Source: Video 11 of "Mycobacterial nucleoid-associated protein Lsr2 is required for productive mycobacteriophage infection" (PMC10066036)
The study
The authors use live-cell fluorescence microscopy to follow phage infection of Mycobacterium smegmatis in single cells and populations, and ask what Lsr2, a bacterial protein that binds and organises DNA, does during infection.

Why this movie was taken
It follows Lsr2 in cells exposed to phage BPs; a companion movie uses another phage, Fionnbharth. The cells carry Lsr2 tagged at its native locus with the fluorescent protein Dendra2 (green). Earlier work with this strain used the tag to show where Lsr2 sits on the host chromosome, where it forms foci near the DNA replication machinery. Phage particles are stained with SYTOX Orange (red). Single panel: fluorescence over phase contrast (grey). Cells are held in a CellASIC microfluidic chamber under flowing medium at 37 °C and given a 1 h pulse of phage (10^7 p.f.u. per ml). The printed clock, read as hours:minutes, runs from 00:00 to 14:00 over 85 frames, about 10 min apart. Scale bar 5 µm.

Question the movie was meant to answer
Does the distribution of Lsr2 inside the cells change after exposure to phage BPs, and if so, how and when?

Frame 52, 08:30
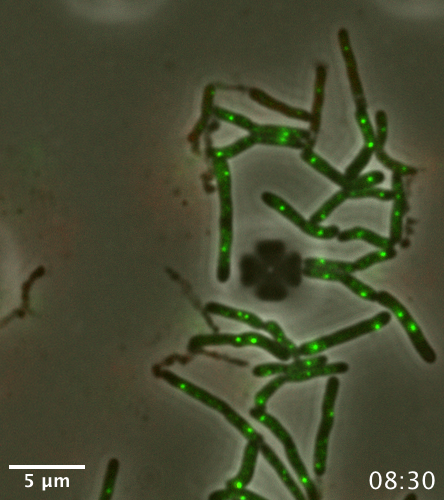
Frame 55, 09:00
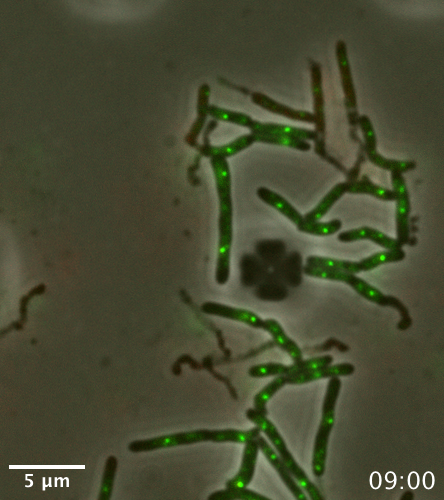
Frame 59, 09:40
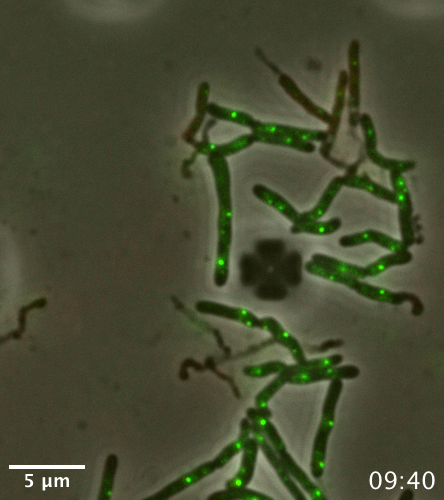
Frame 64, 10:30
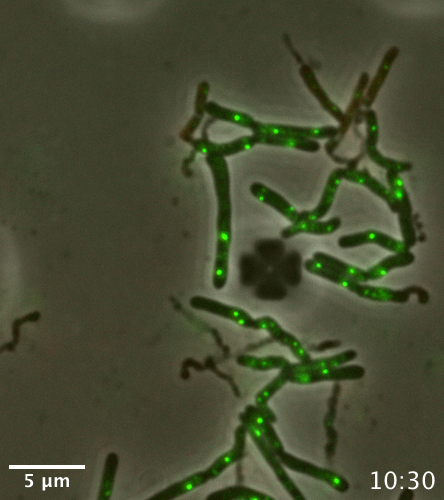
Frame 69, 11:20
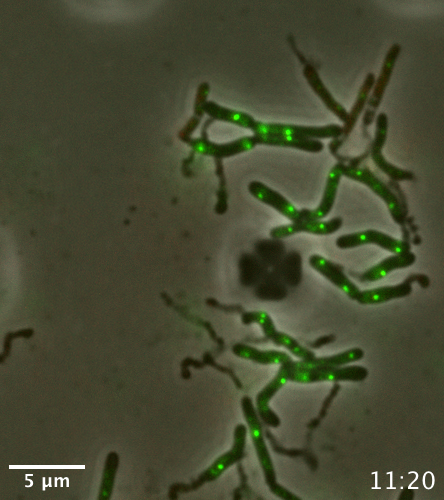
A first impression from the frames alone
Half of an intact cell becomes swollen and empty of Lsr2 foci before lysis. Seen: the upper half broadens and keeps only weak, smooth Dendra2 signal, while two compact foci persist in the lower half; the cell is a ghost by about 11:00. The emptying lasts over an hour, much longer than ordinary focus flicker. Inference: a large phage DNA or virion-assembly zone could exclude the host nucleoid from half the cell, or the nucleoid could condense toward one end. The accompanying width increase suggests weakening of the wall before lysis or a change in turgor.

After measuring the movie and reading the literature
Before phage lysis, host DNA protein is displaced
In one closely tracked BPs-infected mycobacterium, the bright spots of the DNA-binding protein Lsr2 slid into one half of the cell about an hour before it burst, and 5 other hand-picked cells had a smooth, spot-free end before bursting; whether growing phage material pushes the host chromosome aside is untested.

What cannot be tested comes first. Nothing in this movie labels BPs DNA, capsids, the whole nucleoid or septa, and there is no second Lsr2 + BPs movie. So the event below is seen; its cause is not.

In the target rod two Lsr2 foci hold still until about 09:10, one in each half. Then the upper focus slides about 4 µm, through midcell, in roughly an hour, and the lower one moves the same way toward the far pole. Their spacing halves, 5.1 to 2.5 µm. The upper half is left with an even, dim green; the smooth run from its pole grows from under 0.5 to 4-4.7 µm. Total green is not lost while the upper share falls from 0.52 to 0.34: the protein moved. The rod is a ghost at 11:00.

The swelling needs correcting. The whole rod widens from before the emptying, and part of the early step coincides with lysis of a touching neighbour.

Five other hand-picked cells also had a smooth end of 2.3 µm or more, and all six lysed. Packing to one side is clear in 4 of 6; V and P are less simple. Against this, one pre-phage axis of 11 has a 3.0 µm smooth end, longer than in four of the six, and smoothness values overlap. Only T and A stand clear, and the share of all lysing cells is unknown, since the automatic measure failed its positive control.

Lsr2 lies within the nucleoid in uninfected cells (PMC7858621). I therefore favour, at about 55%, a host chromosome displaced by an expanding BPs zone that does not recruit Lsr2. The shrinking far polar cap fits pushing, and in cell A the emptied end was heavily phage-coated, but that is one cell, and the target carried little stained phage. Condensation toward one pole is the main rival (25%). A closed septum is unlikely where the focus crossed midcell, though a later one is possible. A BPs DNA reporter with a HupB marker would decide.

With Fionnbharth, foci dissolve and Lsr2 fills patches. The source paper says such redistribution does not occur with BPs. Both can hold: the foci stay intact but, in the cell tracked here, do not stay put. Fig. 5b skips 07:20 to 14:00 and labels no emptied end. Separation of phage DNA from the nucleoid is known for lambda (PMC7393140), so this is a new case of a known kind.

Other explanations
1) Nucleoid condensation or collapse toward one pole, with the smooth zone only nucleoid-free cytoplasm: about 25%. For: spacing halves and foci brighten. Against: collapse to a common centre does not predict both foci moving the same way; tethering to one pole would. Not separable without a phage label.
2) Chromosome segregation/division making an anucleate part: about 10%. For: Lsr2 foci normally move and split in the cell cycle, one travelling further. Against: the focus crosses midcell (frames 57-61) and phase shows no constriction. A septum made after the crossing is not excluded.
3) Host DNA degraded in one half, Lsr2 released: about 5%. Against: total not lost, foci intact.
4) Drift, bleaching, overlap or selection of cells: about 5%. Against for T: sharp focus in the same cell, no loss of total, continuous track. Selection remains a real limit for the other five.
Widening: general late change, or partly an edge effect of the lysed neighbour; not evidence for any of these.

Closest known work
Nearest, opened: PMC10066036 (source): same movie; BPs leaves Lsr2 foci as foci. Left as new: the foci change position, and a Lsr2-smooth end appears before lysis. Nearest outside it, opened: PMC7393140: lambda DNA and the E. coli nucleoid keep mostly apart early, and the nucleoid separates phage compartments; same mutual exclusion, but other host, phage labelled, and the nucleoid not packed to one end in the passages read. PMC7858621, opened: in uninfected M. smegmatis Lsr2 foci stay in the nucleoid and move asymmetrically in the cell cycle; no phage. Abstract or opening only: PMC7589130, phiKZ pseudo-nucleus separates phage and host DNA. PMC13484751, D29 on M. smegmatis, tool call made but only the abstract is available; asynchronous lysis, nothing on the nucleoid. A search for SPP1 compartments did not return the study that I recall, so that lead was not tested.

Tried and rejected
Whole-field cell area far from any punctum: its mask dropped the dim ends, so it missed cells A and V that are plain to see; numbers showed no clear rise in the main movie, and this null is not used either way. Longest focus-free run anywhere: does not separate late cells from pre-phage cells (up to 7.7 µm pre-phage), because normal cells have minor foci between major ones. Terminal run and smoothness: separate T and A, overlap for B, D, V, P. Swelling confined to the emptied half: rejected. First kymograph script failed on a library import.

